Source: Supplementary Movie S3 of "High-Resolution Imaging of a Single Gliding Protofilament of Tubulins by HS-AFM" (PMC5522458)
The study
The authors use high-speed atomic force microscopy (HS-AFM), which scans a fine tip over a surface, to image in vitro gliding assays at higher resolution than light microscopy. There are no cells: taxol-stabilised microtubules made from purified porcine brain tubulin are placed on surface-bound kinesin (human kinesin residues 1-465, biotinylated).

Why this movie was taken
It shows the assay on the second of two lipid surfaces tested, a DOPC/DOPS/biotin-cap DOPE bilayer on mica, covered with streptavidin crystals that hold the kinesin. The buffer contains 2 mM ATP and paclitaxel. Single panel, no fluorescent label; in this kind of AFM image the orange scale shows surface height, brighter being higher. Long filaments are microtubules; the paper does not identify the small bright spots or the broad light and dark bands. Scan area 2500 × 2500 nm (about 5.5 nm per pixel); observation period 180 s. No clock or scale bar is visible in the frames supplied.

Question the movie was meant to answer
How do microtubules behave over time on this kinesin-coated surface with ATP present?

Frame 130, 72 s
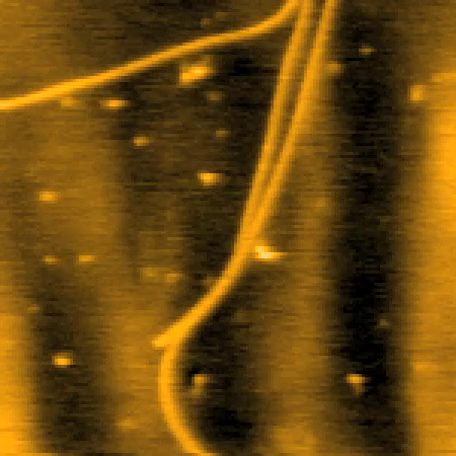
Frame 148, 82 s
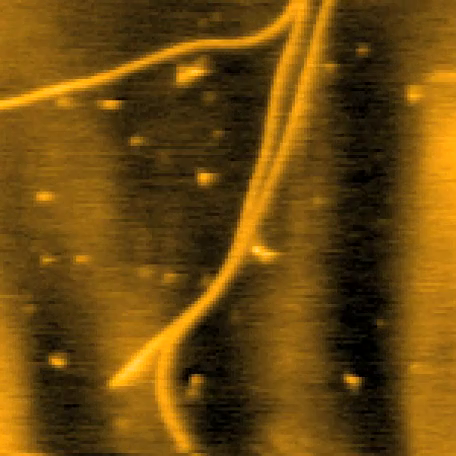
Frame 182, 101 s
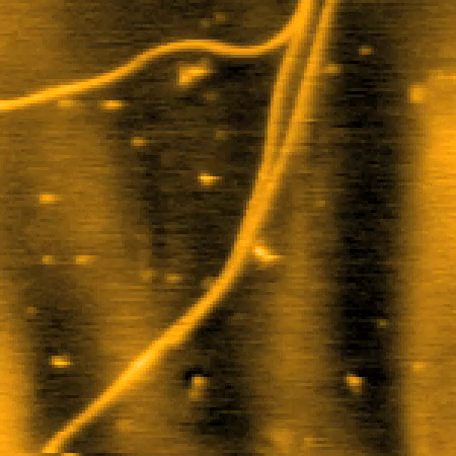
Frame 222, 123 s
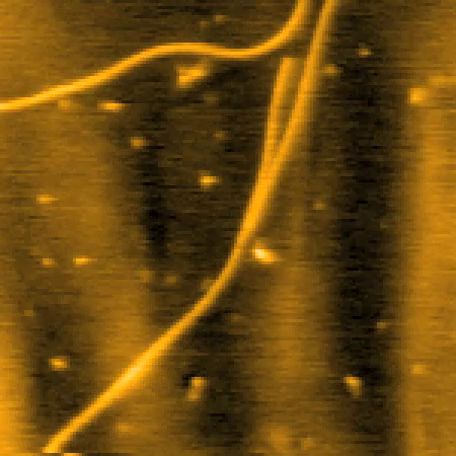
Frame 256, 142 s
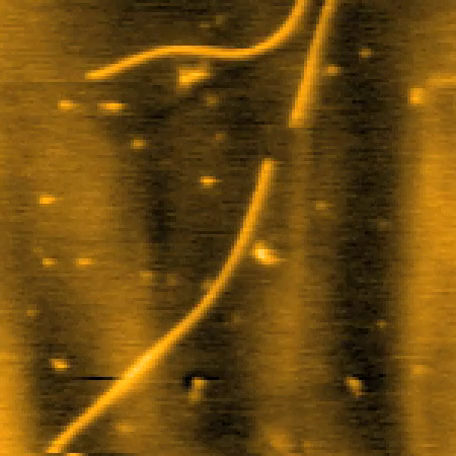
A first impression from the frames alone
The two antiparallel shafts close together sideways from behind their first contact, and the shape stays after they part. Seen: at about 66 s the second microtubule's shaft is almost straight, and a gap separates it from the first down to near the flank particle. From about 77 to 103 s the shaft becomes bowed. Its middle shifts roughly 30-50 nm toward its neighbour, and the merge point moves back toward the entry edge by roughly 300 nm (estimated by eye from the sheets). This corrects earlier notes saying the shaft barely shifted. The tail at 133-142 s still lies on the displaced path, with no spring-back as the neighbour leaves. Inference: the shift is toward the outer side of the second filament's own turn, so tension-driven corner cutting would move it the wrong way. Compression fits, perhaps beginning with the third filament's collision at 65-69 s, and so does weak lateral zippering. Lack of spring-back suggests that motors re-attached in the new position rather than a bond holding the pair.

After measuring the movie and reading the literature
Gliding microtubule's shaft bows sideways toward its neighbour
In one event, the middle of a microtubule gliding past another in the opposite direction slowly moved about 35 nm sideways toward it and mostly kept the new line after the neighbour left; the cause is untested, but a bent stretch of the neighbour, lying beside no other filament, also bowed outward, so attraction is not required.

The cause of this movement cannot be tested with the movies supplied: it is one pair in one movie, none of the three other movies opened holds a comparable pair, and the rear of the moving filament is out of view.

Kinesin on a streptavidin crystal drives three microtubules here. MT1 leaves upward; MT2 enters beside it and glides the opposite way; MT3 hits the pair near the top at about 65 s. The first reader noticed that MT2's shaft, well behind its tip, moved sideways toward MT1 and stayed there.

The movement is real. After drift correction, MT2's outer flank moved 6-7 display pixels, about 35 nm, in rows 175-215 between 50-57 and 106-112 s. At row 115 it did not move, and MT1 moved by about 1 px or less. Residual x error is at most about 8 nm. Pair width fell from 30 to 19 px at row 215, close to one filament diameter of spacing, but a gap remained higher up. The merge point retreated about 450 nm from 57 s. After MT1 left, MT2 kept most of the shift: unchanged within about 3 nm in rows 175-195, with a return of up to 2 px at row 215.

The bow points to the outside of MT2's turn, against simple tension. Outward movement was seen in 3 of 3 filaments, but only MT1's loop (about 90 nm in 50 s) lay beside no other microtubule, and a fixed particle sits inside it. MT2's tip slowed from about 43 to 31 nm/s after 67 s, yet its tail later ran equally slowly in another stretch, so speed alone proves nothing. Against this reading, MT1's nearly straight shaft in the same rows did not bow while alone, over a short window. I therefore favour compression-driven bowing only at about 55%.

Zippering stays possible. Low rows closed first, but half-closure did not run upstream in order, and rows 175-195 moved fully while still 40-50 nm apart. MT3's collision did not start the movement, because the lowest rows had already shifted 10-15 nm; it may have helped later. Keeping the new line fits motor re-attachment but does not rule out an earlier bond.

The paper cites Movie S3 only for motility, and its figure of a microtubule on this lipid shows a single filament. Buckling of kinesin-driven microtubules with pinned tips is known. What remains new is one nanometre-scale bow behind a moving tip, beside an antiparallel neighbour.

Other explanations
1. Lateral zippering (attraction or a link in the antiparallel overlap), about 20%. FOR: low rows close first; only MT2 moves; spacing ends near one diameter at row 215; straight MT1 alone did not bow. AGAINST: half-closure does not run in upstream order (rows 145-155 before 175-195); rows 175-195 moved as far as any while still about 40-50 nm centre to centre; MT2's tip ran off MT1 at about 70 s; no crosslinker or crowder is listed; MT1's loop moved without a partner. Keeping the shape afterwards does not exclude an earlier bond.
2. Compression triggered by MT3's collision at about 64-69 s, about 10%. FOR: rows 135-195 begin mainly at 71-74 s and most of their movement follows it. AGAINST: rows 215-235 had moved 1.7-2.7 px by 63-66 s; rows nearest the collision (70-105) did not move toward MT1; MT3 turns against MT2's travel, which should give tension downstream (inference).
3. Push by the scanning tip, about 9%. FOR: MT2 moved along the fast axis; tip force was not varied. AGAINST: MT1 and upper MT2 did not move; MT1's loop moved the opposite way, MT3 vertically.
4. Drift or broadening artefact, about 4%. Residual x error up to 8 nm and coarse native pixels limit precision; the row dependence, outer flank and MT2-alone position argue against it.
5. Thermal wandering, about 2%: slow, one-directional, persistent; not modelled.

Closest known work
Nearest opened: PMC9719553 (passages): gliding MTs whose leading tip is pinned buckle because motors push from behind. Same: motor-driven bending of a gliding MT. New here: the tip keeps moving, the bow is only about 35 nm, and it lies beside an antiparallel neighbour.
PMC8866476 (opened in passages): simulated MTs follow their leading tip's path below forces that cause dissociation; the fluctuating front extends over 2-3 motors. Differs: our shift lies hundreds of nm or more behind the tip.
PMC6510761 (opened in passages): buckles between bound kinesins up to about 70 nm from the surface at low density; out of plane, no partner.
PMC6904222 (opened in passages): driving and resisting kinesins on one MT; a source of internal load, no lateral shift reported in the passages read.
PMC4657045 (abstract only): buckling on kinesin under imposed compression.
PMC7244531, PMC10987665 (abstracts only): antiparallel MTs crosslinked by mitotic motors; different motor and geometry.
Searches on MT-MT collision and alignment found no nanometre-scale record of shafts closing behind first contact; open papers only.

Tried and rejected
First drift routine failed and was replaced by patch correlation. The 10 px plateau in fitted separation, which looked like a fixed 50 nm gap, was rejected after the synthetic test. Single-Gaussian fits at rows 245-255 failed and were not used. MT1's loop at row 350 after 72 s, and MT3 at columns 60, 110 and 200, are contaminated by MT2 or spots and were not used; MT3's column 170 was used only after 54 s. S5 spacing was scanned but the field pans, so it is no test. A clean upstream zip wave was considered and not supported by half-closure times.

